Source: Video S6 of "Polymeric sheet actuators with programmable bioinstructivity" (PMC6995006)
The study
The authors culture human adipose-derived mesenchymal stem cells (hADSCs) on shape-memory polymer sheets. A programmed sheet (p-SMPA) changes shape when the temperature is cycled between 37 and 10 °C, so its cells receive both thermal and mechanical stimuli. A nonprogrammed sheet (np-SMPA) is meant to deliver the temperature change alone. They test how these stimuli affect cell signalling and differentiation.

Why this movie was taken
It is the temperature-only condition (label: ΔT+ Δε-), to be compared with cells on the programmed sheet. Living hADSCs on an np-SMPA sheet, in competitive differentiation medium, are loaded with the calcium indicator Fluo-4 (green, brighter when intracellular calcium rises). Single panel, laser scanning confocal microscope, one image every 5 s for about 18 min (228 frames). There is no printed clock; the label at top left gives the temperature stage ("37 °C" in the first frame, "Heating" in the last). Scale bar 50 µm.

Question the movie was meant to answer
Does intracellular calcium in these cells change during a temperature cycle without sheet actuation, and if so, when and in which cells?

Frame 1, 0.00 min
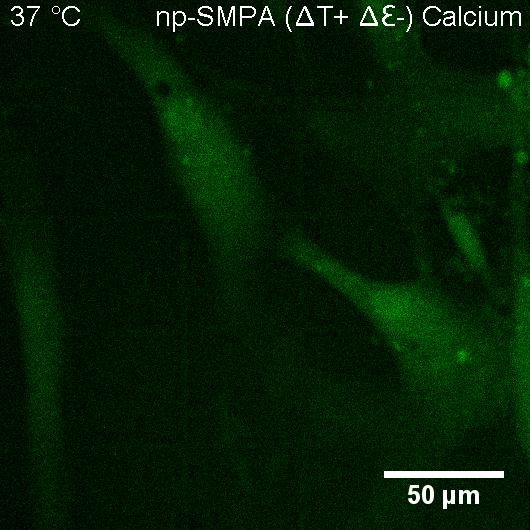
These human adipose-derived stem cells are at rest at 37 °C, holding cytosolic calcium low while the differentiation medium offers them competing fates. In cells generally, plasma-membrane pumps and exchangers expel calcium and SERCA loads it into the endoplasmic reticulum, against leaks and entry through store-operated, TRP and stretch-sensitive channels. Mesenchymal stem cells can also release stored calcium through IP3 receptors in spontaneous oscillations.

Cooling could raise calcium by slowing the ATP-driven pumps or opening cold-sensitive channels, and rewarming could reverse this. Because the nonprogrammed sheet should not actuate, the movie tests temperature without the imposed stretch.

The cells are spread and elongated, and one extends a tapered process toward its spindle-shaped neighbour; whether they touch is unclear. Fluo-4 is dim and diffuse in all of them, with no cell flashing and no obvious wave front, which fits a resting baseline. The signal is stronger in the cell bodies than in the thin process, probably because the bodies are thicker, so these differences need not mean different calcium levels. Bright puncta may be dye trapped in vesicles, and the round dye-free spot in one cell may be a vacuole or lipid droplet. Fluo-4 is itself temperature-sensitive, so each cell must be compared with its own baseline.

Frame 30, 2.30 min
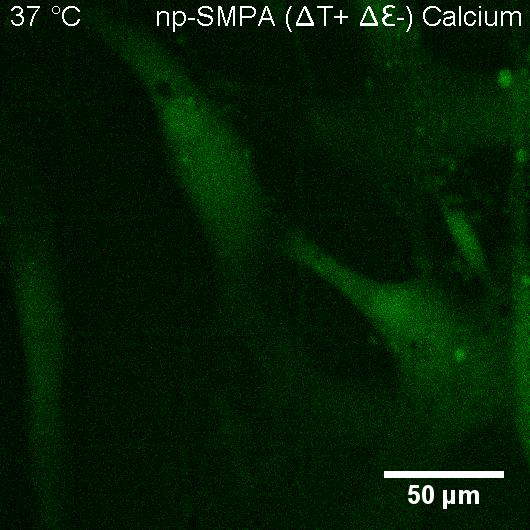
The cells keep their cytosolic calcium near the resting level through these first 2.3 minutes at 37 °C, so extrusion and store uptake are probably balancing leak and entry. Fluo-4 stays dim and diffuse in the two large central cells, the elongated cell beside them and the small spindle-shaped cell. None shows a sustained rise, a transient that stands out from the flicker, or a wave passing along the tapered process.

This gives each cell its own reference before the temperature changes, and the steady signal also argues against marked dye loss or bleaching so far. It does not show that these cells lack spontaneous activity: in other mesenchymal stem cell cultures, oscillations can be minutes apart, so a quiet window this short could fall between them. The cells also keep their outlines and attachments, with no sign of the sheet deforming beneath them, as expected without actuation.

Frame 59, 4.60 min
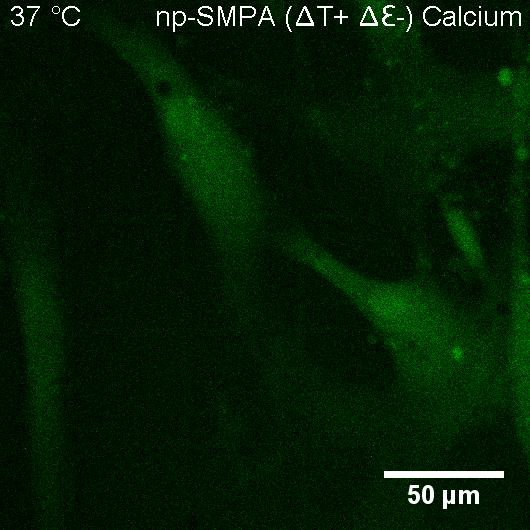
The cells stay at calcium rest through a second 2.3 minutes at 37 °C, and Fluo-4 remains dim and diffuse in every cell that can be followed, with no transient or wave along the process. The quiet baseline now spans about 4.6 minutes, so frequent, large oscillations are unlikely in these few cells. Slower ones, or brief events between the frames examined, remain possible. Pumps and stores are probably still offsetting leak, and the steady signal again argues against substantial dye loss.

The bright spot in the broad cell keeps its brightness and nearly its place, as dye held in a vesicle would, rather than flaring and fading like a local calcium release. The dye-free spot in the neighbouring cell also persists, looking slightly crisper, and the tapered process can be traced a little nearer to that cell. A small focus change could explain both, so I would not call this process growth or a new contact.

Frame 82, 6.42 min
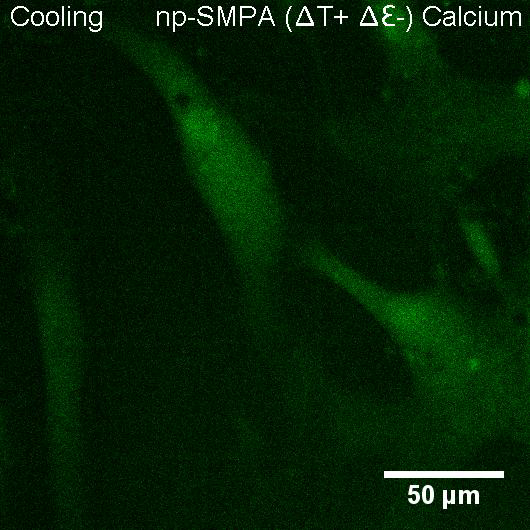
The cells have entered cooling, which begins between 4.60 and 4.92 min, and their cytosolic calcium shows no clear shared response in its first minute and a half. The spindle-shaped cell is the exception: its Fluo-4 has climbed slowly, and by 6.42 min it is about a fifth to a quarter brighter over the cell-free background than at 37 °C, most beside the dye-free spot. The broad cell and the far elongated cell stay near baseline, and no cell flashes or sends a wave along the tapered process. The actual temperature reached is not shown.

If the spindle cell's rise is real, it would suit a cell whose pumps or cold-sensitive entry respond at milder cooling than its neighbours'. The small neighbour loses about a fifth of its signal, the bright spot in the broad cell fades late in the interval, and the cell-free background brightens, however, so a focus change could explain much of the difference.

All the cells are carried about 9 µm in the same direction while keeping their shapes and spacing. This is probably thermal drift of the sheet or stage rather than migration, and it gives no evidence of appreciable in-plane stretch.

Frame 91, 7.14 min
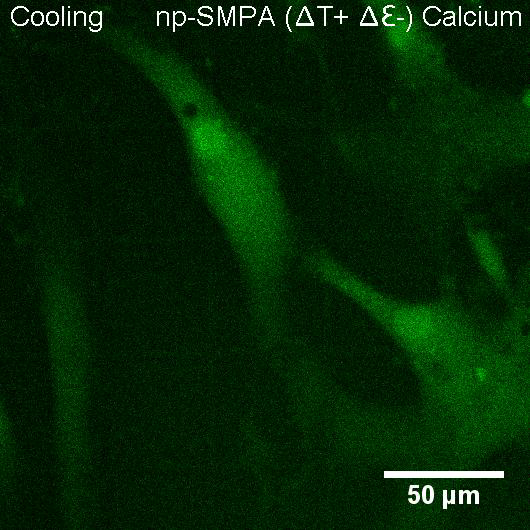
The cells may be starting to raise cytosolic calcium about two minutes into cooling, but the evidence is not yet clean. Until 6.98 min the spindle-shaped cell keeps its slow climb while the broad cell stays flat and the small neighbour sinks well below its 37 °C level. By 7.14 min all three brighten together, as does the cell at the upper edge, while the elongated cell on the far side hardly changes. Compared with 37 °C, only the spindle-shaped cell (about 70% up in its body) and the broad cell (about a quarter up) are clearly raised. The small neighbour has only regained most of what it had lost.

A rise without a travelling front would fit each cold cell losing pump and SERCA activity, or admitting calcium, rather than a signal passed between cells. But the presumed vesicle in the broad cell fades until 6.98 min, then returns sharply with the cytosol, and cell edges look crisper while the haze between cells thins. Refocusing could therefore explain much of the step; a rise that persists or grows at stable focus would favour calcium.

The cells move together by another 5 µm or so with their spacing kept, again consistent with thermal drift without appreciable stretch.

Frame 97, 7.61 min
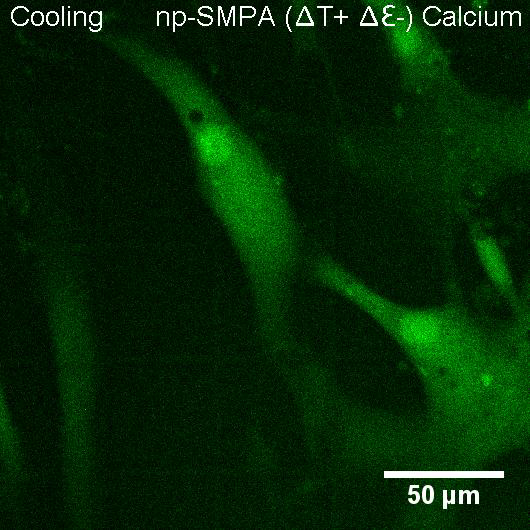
The broad cell, the spindle-shaped cell and the small neighbour are probably admitting or retaining more calcium as cooling nears its third minute. The brightening hinted at by 7.14 min persists and grows steadily over about 30 s: the broad cell and the small neighbour both gain more than half again, and the spindle-shaped cell, already ahead, gains about a quarter. Over the cell-free background, the broad and spindle cells now stand at about twice their 37 °C level and the small neighbour at about one and a half times. The elongated cell on the far side stays dim. A climb without a flash or travelling front fits cold-slowed extrusion and SERCA uptake, or steady entry, better than a burst of IP3-driven release.

Fluo-4 is strongest in a rounded region about 15 µm wide at the base of the broad cell's process, and in a similar one beside the spindle cell's dye-free spot. These are probably nuclei, where calcium follows the cytosol and dye often looks brighter.

Small vacuoles and debris also sharpen, so refocusing still contributes, and cold can brighten the dye itself. The cells drift together another 3 µm or so, without visible stretch.

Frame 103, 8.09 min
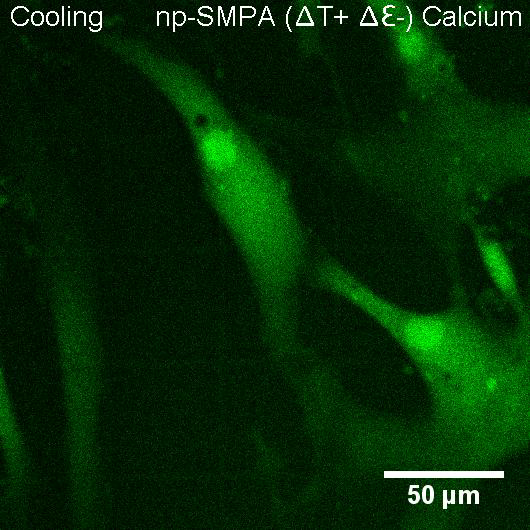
The broad cell, the spindle-shaped cell and above all the small neighbour keep accumulating calcium past three minutes of cooling, probably because chilled pumps and SERCA no longer fully offset leak and entry. Fluo-4 climbs in small, sustained increments over these 30 s without a spike or recovery, and it does so in cell bodies, the tapered process and the presumed nuclei together. The pale, flat cell beneath the upper-edge cell rises too. No lag or front is resolved at 5 s per image, so nothing suggests the cells are relaying a signal to one another.

The presumed vesicle and a debris speck near the upper cell keep the same brightness while the surrounding cytosol brightens, so refocusing explains less of this rise than of the step at 7.14 min. A dye simply brightened by cold should scale every cell's own baseline alike, yet the broad and spindle cells stand at more than twice theirs and the far elongated cell only about a quarter above. That difference argues against dye temperature as the whole cause, unless the far cell is partly out of plane.

The cells drift together about 3 µm, still without visible stretch.

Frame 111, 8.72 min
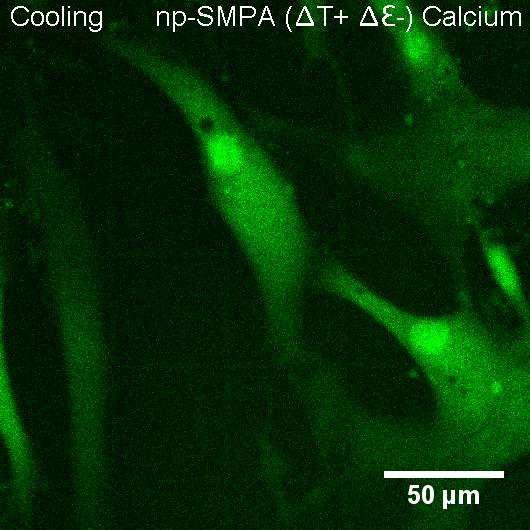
The broad cell and the spindle-shaped cell are nearing a raised calcium level almost four minutes into cooling, as if slowed extrusion and SERCA uptake were again coming close to matching leak and entry. Their Fluo-4 signal, well over twice the 37 °C level above background, gains only about 5–10% over these 38 s, much less than in the half-minute before. The small neighbour slows in the same way. No cell spikes, recovers or passes on a wave.

The dim elongated cell on the far side brightens slightly and can be traced further along its length, while a cell beyond it brightens more clearly. These cells may be responding later or more weakly, which would fit cell-to-cell differences in pump capacity or calcium entry. However, drift is bringing more of the outermost cell into view. The presumed vesicle in the broad cell stays steady, but the debris speck near the upper cell sharpens, so a slight change of focus or tilt on that side could contribute.

The cells move together another 2–3 µm with shapes and spacing kept, again without visible stretch.

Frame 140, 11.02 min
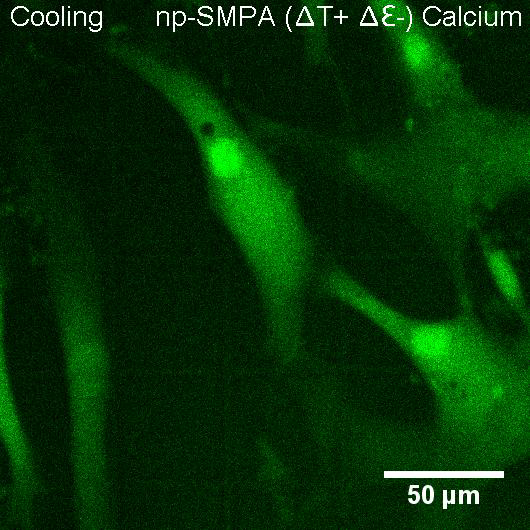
The spindle-shaped cell holds its raised calcium through more than two further minutes of cooling, rising a few percent more, while the broad cell peaks near 9 min and slips by 5–10%. No cell shows a spike or wave. Entry and leak are probably balanced against cold-slowed extrusion and SERCA uptake at a higher level. Brief store release would be expected to decay, but a dye held at a steady low temperature would plateau too.

The small neighbour does not hold: after about 9 min it loses roughly a fifth of its signal by 11.02 min. The presumed vesicle in the broad cell weakens by about as much, so the optical section may be leaving that side of the field rather than the cell recovering.

The elongated cell on the far side behaves differently. It doubles in brightness between about 8.9 and 10 min, most around a probable nuclear swelling, and then begins to fade. This could be a late, transient calcium rise, since the broad and spindle cells stay nearly steady during it. Its upper end ends fainter than it began, however, so a tilt of the focal plane through this cell remains possible.

Drift slows to about 2 µm over the whole interval, suggesting that the sheet is nearing a steady temperature, and the cells still show no stretch.

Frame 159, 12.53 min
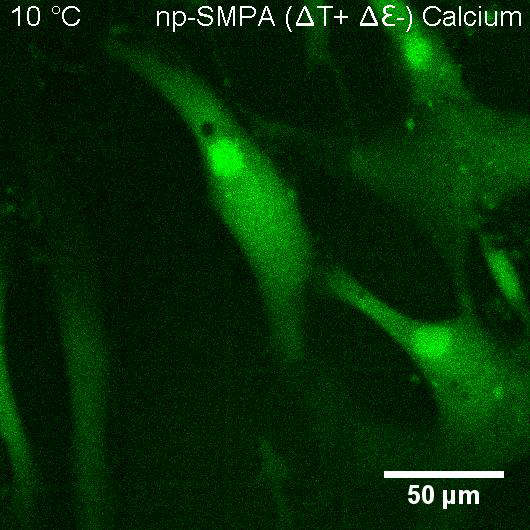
The spindle-shaped cell reaches 10 °C, labelled between 12.29 and 12.53 min, with calcium still on its raised plateau. Arrival at the set temperature triggers no new release there: Fluo-4 in its body and presumed nucleus hardly changes. Cold-slowed extrusion and SERCA uptake probably still balance leak and entry at this higher level, although dye brightened by cold remains an alternative.

The broad cell and the small neighbour fade slowly until about 12.2 min, then brighten for some 15 s just before the 10 °C label appears. The presumed vesicle and debris sharpen with them and the haze between cells thins, so this is probably refocusing rather than a calcium signal. By 12.53 min the broad cell's body has lost about a quarter of its signal within five seconds, too abrupt for chilled pumps clearing calcium, while its process holds.

The elongated cell on the far side loses its swelling gradually from about 10 min onward, well before the refocusing at 12.2 min. That would fit a late rise decaying, but also a slow tilt of the focal plane, so its earlier brightening stays unexplained.

The cells now drift by less than about 1 µm and show no stretch.

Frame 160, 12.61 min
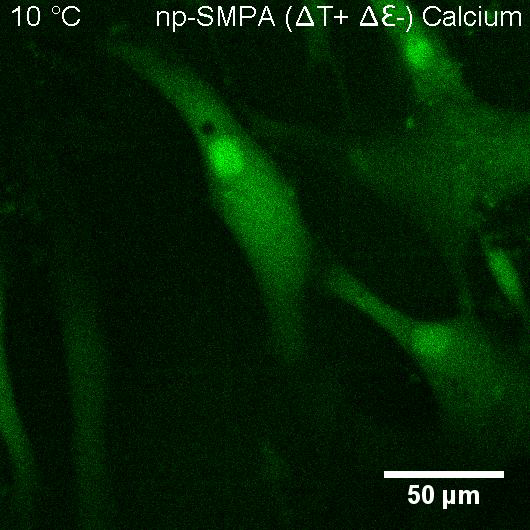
The cells have probably not cleared calcium in these five seconds at 10 °C; the abrupt loss of Fluo-4 signal is better explained by less light reaching or leaving the sheet. The broad cell dims most, by more than half, through its process, cytosol and presumed nucleus, but the spindle-shaped cell, the small neighbour, the elongated cells and the cell-free background fade in the same step. The loss deepens smoothly across the field toward the broad cell's side rather than following cell outlines. The presumed vesicle and debris fade with the cells, although neither should follow cytosolic calcium. Cold-slowed pumps and SERCA would also be unlikely to lower calcium this fast in separate cells at once.

The spindle cell's presumed nucleus and dye-free spot keep their sharp edges, so simple defocus does not account for the dimming there. Condensation on the cold optics or dish would fit, but nothing here shows it. A real fall in the broad cell could be hidden. The cells keep their shapes and move by little more than 1 µm, without visible stretch.

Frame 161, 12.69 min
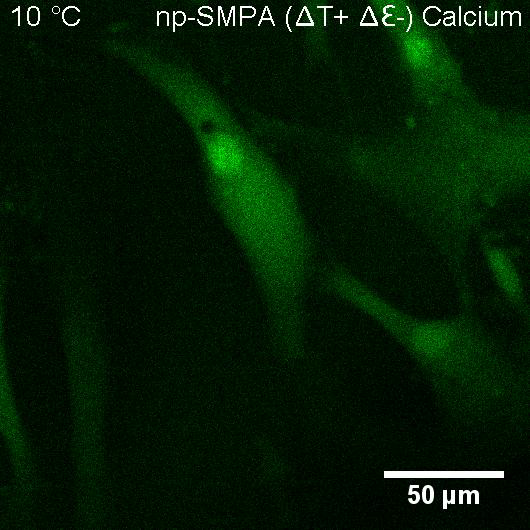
The cells probably still hold their calcium about as before at 10 °C, because this second five-second loss of Fluo-4 is again shared by everything in view. The broad cell and its process, the small neighbour, the far elongated cell, the upper-edge cell and the cell-free background all fade, with the same smooth gradient across the field as at 12.61 min. Pumps clearing calcium would darken cells, not the spaces between them.

The spindle-shaped cell's presumed nucleus and cytosol fall together, keeping their relative brightness, and the edges of the nucleus and the dye-free spot stay as sharp as before. This favours reduced light over the optical section leaving the cell. Calcium generally passes through nuclear pores within seconds, so a real fall would also lower both compartments together, and a small one could be hidden.

No cell flashes or passes on a wave, and all keep their shapes and spacing, without visible stretch.

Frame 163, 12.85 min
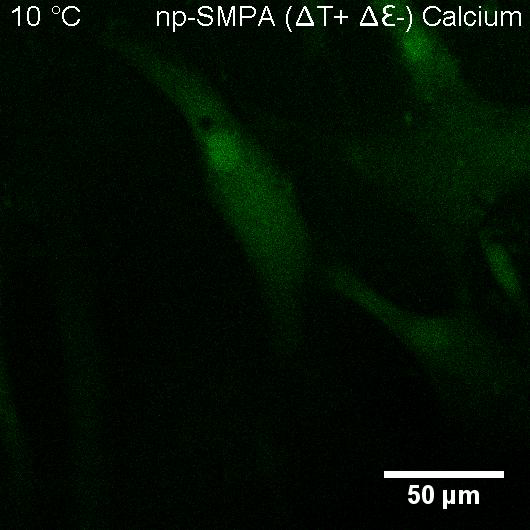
The cells lose Fluo-4 signal almost everywhere in these ten seconds at 10 °C, but this is still probably not calcium clearance. Cold-slowed pumps and SERCA should not empty separate cells this quickly and in step, and the cell-free background darkens to well under half its brightness, as does a debris speck near the upper cell. The spindle-shaped cell's presumed nucleus and cytosol fall together, as a real calcium drop would also produce, so some decline could be hidden.

The spindle cell's dye-free spot and nucleus stay sharp, so the optical section still passes through the cell. Reduced light delivery or collection, perhaps from condensation on cold optics, explains the dimming better than loss of focus. The loss is again deepest on the broad cell's side, so that cell's extra darkness need not be biological.

All the cells move together by about 2 µm, so drift has resumed, probably from the sheet or stage, with spacing kept and no visible stretch.

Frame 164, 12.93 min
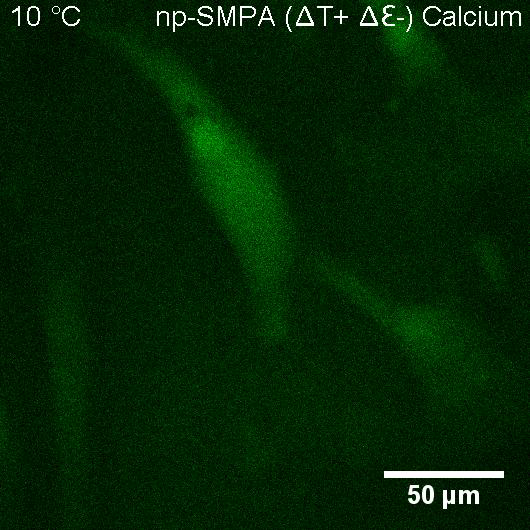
The cells have probably not launched a calcium rise at 10 °C in these five seconds, although Fluo-4 brightens through the spindle-shaped cell, the broad cell's body and process and the dim elongated cell on the far side. Cell-free areas brighten several-fold in the same step, so light delivery or collection has recovered. Cold-slowed pumps or cold-sensitive entry would not brighten the spaces between cells.

The small neighbour and the upper-edge cell do not share the gain above their surroundings, and the spindle cell's dye-free spot and presumed nucleus lose their sharp borders. The optical section has therefore shifted as well, and it is hazy through every cell. All the cells jump about 7 µm together with spacing roughly kept, so the sheet or stage moved without appreciable stretch.

A sudden jump, a new focus and returning light together would fit someone wiping or readjusting the set-up, or the stage slipping, so condensation clearing at this moment remains possible. Brightness across this step cannot be read as calcium.

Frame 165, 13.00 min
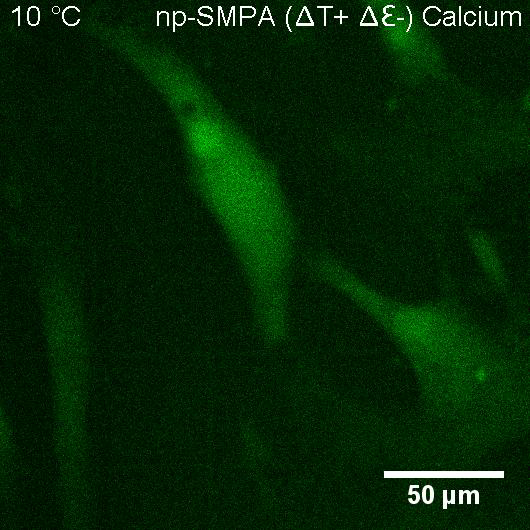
The spindle-shaped cell still has raised Fluo-4 when the view recovers at 10 °C, but the broad cell returns only to about its 37 °C brightness. Within about five seconds the optical section moves back into the cells: the broad cell's body, presumed nucleus and process brighten, its presumed vesicle reappears as a sharp spot, the spindle cell's nucleus stands out again and the small neighbour becomes distinct. Cell-free areas dim slightly meanwhile, so this is not simply stronger illumination, and a calcium rise would not bring back the vesicle or sharpen cell edges.

The spindle cell's body sits at about twice its 37 °C level over background, whereas the broad cell, at the plateau about two and a half times its own, has lost that excess, and the small neighbour lies below its baseline. The recovery argues against lasting dye leakage. Either calcium in the broad cell fell during the dark half-minute, or its focal plane is not yet the one that made it look so bright on the plateau.

No wave passes along the process; its clearer tip near the spindle cell is better visibility, not growth. The cells barely move and show no stretch.

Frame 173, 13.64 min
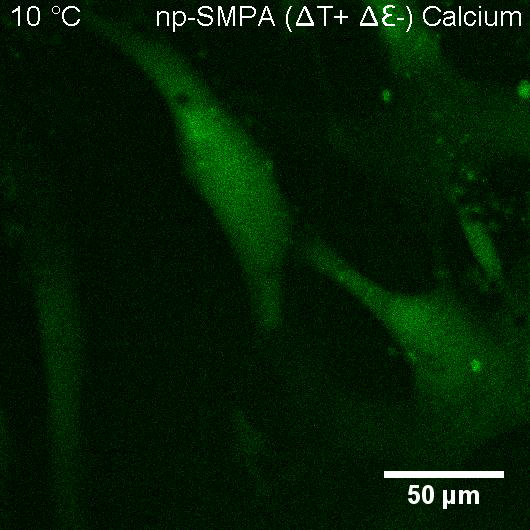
The broad cell and the small neighbour sit at about their 37 °C Fluo-4 level through these 38 s at 10 °C, so they no longer show the raised calcium suggested during cooling. The broad cell's body changes little and ends within about 10–15% of its first-minute brightness, although its presumed vesicle is now as sharp as it has been. Heating has not begun, so rewarmed pumps cannot explain the lost excess. Calcium may have adapted in the cold, or the plateau may have owed much to the height of the optical section.

The spindle-shaped cell is still above its 37 °C level but is losing that excess. After a further step up at 13.08 min its body falls by about a third, and its presumed nucleus fades further and nearly blends into the cytosol by 13.64 min. Part of this is probably the optical section moving below the nucleus toward the sheet: puncta, perhaps dye-holding vesicles, appear along the broad cell's process and the spindle cell's flank, while surrounding debris sharpens. A real calcium decline in this cell could be mixed in.

No spike or wave links the cells. The cells drift together about 4 µm with spacing kept and no appreciable stretch.

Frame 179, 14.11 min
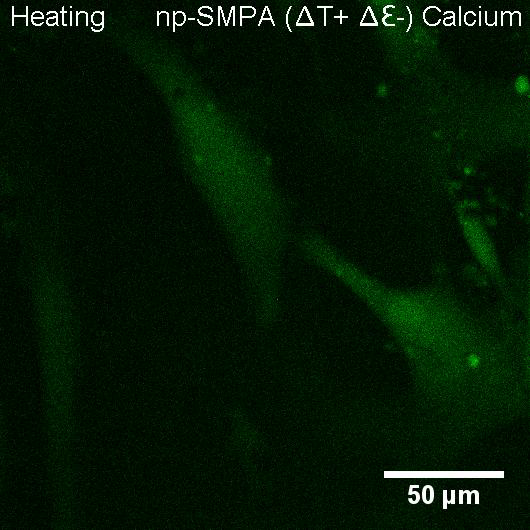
The cells begin rewarming between 13.96 and 14.04 min, but the spindle-shaped cell was already losing Fluo-4 signal at 10 °C, so recovering pumps and SERCA cannot have started its decline. Its cytosol and presumed nucleus fade gradually, roughly halving over these 28 s to just under their 37 °C level, with no sharp drop or wave when heating starts. The broad cell dims by about 15%, the far elongated cell by about a quarter of its weak signal, and the small neighbour hardly at all.

A shared temperature effect on calcium or dye would not readily explain this order. The optical section may still be sinking toward the sheet: puncta stay visible on the spindle cell's flanks while its dye-free spot fades, and the presumed vesicle in the broad cell stays sharp. Calcium falling back to rest in the spindle cell would also fit its return to the starting level. A few seconds of heating are too short to test reversal.

The cells drift together about 2–3 µm, without appreciable stretch.

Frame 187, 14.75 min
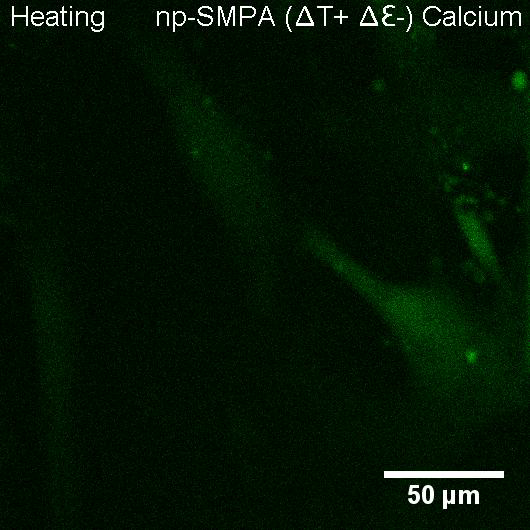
The spindle-shaped cell is losing more Fluo-4 signal than calcium clearance can explain as rewarming proceeds. Its cytosol fades steadily over these 38 s to well under half its 37 °C level, and its lower end is nearly lost. Restored pumps and SERCA should bring a cell back to rest, not far below it. The decline continues the one that began at 10 °C, with no sharp break or wave, so either the optical section is leaving the cell or dye is leaving its cytosol.

The broad cell dims by a fifth to a quarter and the small neighbour by about 15%, both now a little below their own starting levels. The far elongated cell and a faint patch below the spindle cell weaken too. This shared loss is probably optical and accounts for part of the spindle cell's fade, but not all of it. The spindle cell's flank puncta and the broad cell's presumed vesicle lose only a little, so the puncta are outlasting the cytosol around them, as dye held in vesicles would if the cell body were leaking or out of plane.

The cells drift together about 2–3 µm, without appreciable stretch.

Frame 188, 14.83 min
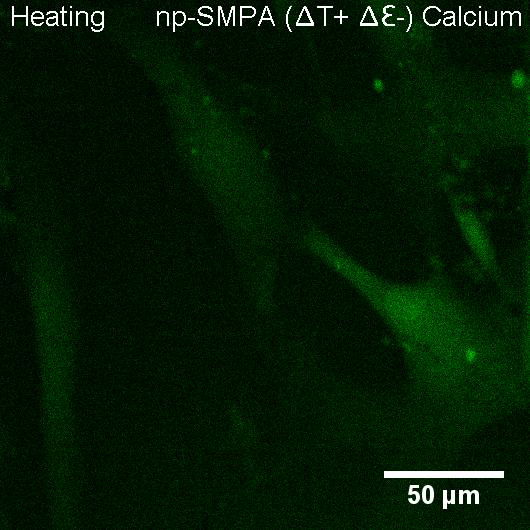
The cells have probably not fired a calcium signal five seconds on. Fluo-4 brightens by about 40% in the broad cell's body and process, and also in the spindle-shaped cell and the far elongated cell, most likely because the optical section has moved back into them. Rewarmed pumps and SERCA should lower calcium, and warming would not be expected to brighten the dye. A synchronous release in separate cells would not sharpen the speck near the upper cell, as happens here. The small neighbour barely changes, while the debris around it blurs, as a shift in focal plane would produce.

The step brings the broad cell back to its 37 °C level, but not the spindle-shaped cell. That cell gains about the same proportion, so its lower end reappears, yet its body stays at about half its 37 °C brightness and far below its cold plateau. The shared optical change therefore explains only a small part of its long fade. A plane that still misses this one cell, or dye lost from its cytosol, could explain the rest.

No wave runs along the process, and the cells shift by less than about 1 µm without visible stretch.

